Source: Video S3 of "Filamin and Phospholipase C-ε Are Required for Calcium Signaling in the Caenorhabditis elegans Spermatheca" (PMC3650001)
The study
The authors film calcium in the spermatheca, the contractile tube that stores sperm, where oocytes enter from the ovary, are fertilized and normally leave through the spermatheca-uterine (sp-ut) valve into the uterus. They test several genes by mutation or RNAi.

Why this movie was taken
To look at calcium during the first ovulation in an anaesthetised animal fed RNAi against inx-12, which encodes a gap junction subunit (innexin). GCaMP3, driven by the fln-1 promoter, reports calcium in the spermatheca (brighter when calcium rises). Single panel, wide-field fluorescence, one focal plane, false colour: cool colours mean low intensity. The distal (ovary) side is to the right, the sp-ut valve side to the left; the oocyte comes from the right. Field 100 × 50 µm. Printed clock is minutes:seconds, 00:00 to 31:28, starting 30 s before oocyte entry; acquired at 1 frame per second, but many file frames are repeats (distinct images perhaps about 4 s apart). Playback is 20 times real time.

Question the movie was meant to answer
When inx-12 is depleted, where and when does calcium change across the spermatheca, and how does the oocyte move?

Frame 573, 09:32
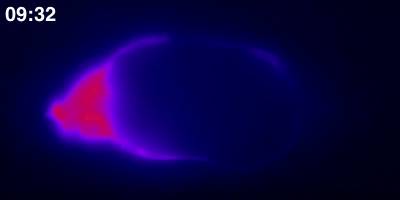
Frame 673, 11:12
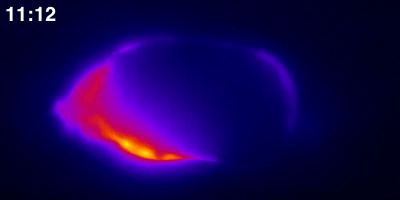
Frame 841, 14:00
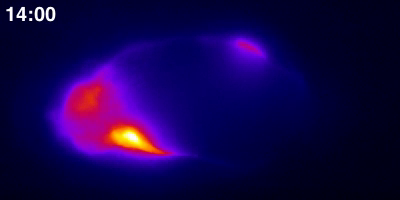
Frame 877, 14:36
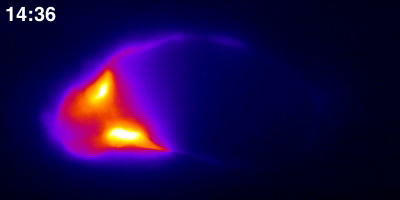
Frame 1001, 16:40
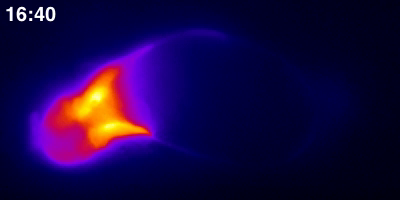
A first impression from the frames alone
Calcium travels backward along the wall, from the valve side toward the ovary. Seen: at 12:48-13:00 and again at 14:36-14:52 the wall beside the proximal cells lights first, then the central wall, then the shoulder, at about 2 µm/s in the first case. Known: the wild-type wave usually runs toward the valve. Inference: the reversed order suggests that some coupling survives but the leading group of cells has moved to the exit side. Stretch passed along the wall as the proximal cells contract could also trigger cells in turn.

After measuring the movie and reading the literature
Backward calcium steps, probably chance timing
In one worm egg-passage pouch depleted of a cell-coupling protein, calcium flashes run backward along the upper wall at least twice, but over the whole movie the two patches flash in either order equally often, so these are probably coincidences between separately timed patches, although a brief relay is not excluded.

What cannot be tested comes first: this is one inx-12(RNAi) animal at 4 s sampling, and cause (chemical relay, stretch or coincidence) cannot be settled without blocking contraction or perturbing single cells.

The backward sequences are seen. At 12:48, 12:56 and 13:04, then again at 14:40-14:52, light appears beside the proximal cells, then the central wall, then the distal shoulder. The rises are large (shoulder 21 to 68 and 22 to 82 units), frames are distinct and calcium-insensitive GFP shows no such bands. The light advances in steps: in event 1 three stretches of wall each peak together, and a single speed fits only event 2.

The reader inferred surviving coupling with the leaders moved to the exit side. Direction counts speak against a moved leader. Of 22 central-wall pulses, 8 are followed by the shoulder within 4-20 s and 8 are preceded by it, with flat phase (p=0.89). The same approach finds direction in wild type, where the proximal end follows the distal end in 7 of 7 pulses. The shoulder's interval is 58.9 s after a central pulse and 55.3 s otherwise (7 and 6 intervals, p=0.32), a test able to see shifts above about 6 s only.

The shoulder patch is nearly regular for part of the movie: 9 of 9 intervals between 784 and 1288 s are 48-60 s by an automatic tracker. Before that, regularity rests on a hand-set path and the automatic tracker does not confirm it. Patches with different rhythms will sometimes line up from exit to ovary.

Evidence the other way: from 732 to 952 s five shoulder pulses in a row each followed a central pulse. That is unusual for a chosen window (p=0.011) but not clearly so after correcting for the search (p=0.20 or 0.06). Central activity leads by about 12 s in that window (r=0.52). Transient locking therefore remains possible. Wall radius shows no detectable stretch before 17 shoulder pulses (p=0.20), but the measure is coarse.

The paper already calls inx-12(RNAi) waves 'asynchronous and non-directional' and the pulses 'stochastic'. Fig 3A' merges both walls, so it cannot show these sequences. In mouse intestine, weaker gap junctions make waves change apparent direction. What is left is small: measured balance of order in this animal, and a patch that for eight minutes is more regular than 'random' suggests.

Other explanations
1) Residual chemical relay, perhaps transient 2:1 locking, about 20%. For: the five-in-a-row run and the local correlation. Against: no overall excess, no detectable interval shift (limit about 6 s). 
2) Stretch relay, about 10%. For: the events fall near the reversal of oocyte movement at about 800 s in Fig 3A. Test run: wall radius at the shoulder before its 17 pulses changed by a mean +0.32 px, p=0.20. This is coarse (1 px steps, 4 s) and does not measure strain along the wall, so the rival is untested rather than excluded. 
3) Leader moved to the exit side, the first reader's inference, about 3%. Against: 8 of 22 each way. 
4) Optical artefact (glow, focus, repeated frames), about 2%. Against: the shoulder peaks while the intervening wall dims; kept frames are distinct; GFP shows no such bands.

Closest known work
PMC3650001 (source; opened at relevant passages): same movie, same conclusion of non-directional, asynchronous waves. Left as new: the backward sequences themselves, their measured balance, and regular shoulder timing at 784-1288 s. 
PMC4740389 (opened, passages): nearest in principle. In mouse intestine and a coupled-oscillator model, lower gap-junction conductance makes phase waves 'frequently changed direction of apparent propagation'. Differs in tissue, species, period (1.2-1.5 s) and use of carbenoxolone. 
PMC7444582 (opened, keyword passages): movie legends give distal-to-proximal pulses; no innexin hit. 
PMC7340503 (opened, keyword search): no innexin passage found.

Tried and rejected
Repeated frames, glow or shape artefact: rejected. One smooth 2 µm/s front: fits only event 2. Whole-movie entrainment: no excess. Stretch before shoulder pulses: null but coarse. My earlier claim of a shoulder clock from 548 s was narrowed, because it rests on a hand-set path and omits weak peaks: the automatic tracker gives CV 0.20 overall, and including weak peaks gives 0.15-0.23. After 1288 s one interval is 76-80 s, and after about 1480 s the patch is irregular; these were left out of the regular stretch. Lower-wall cadence is partly similar at 670-830 s; a shared driver was not tested.

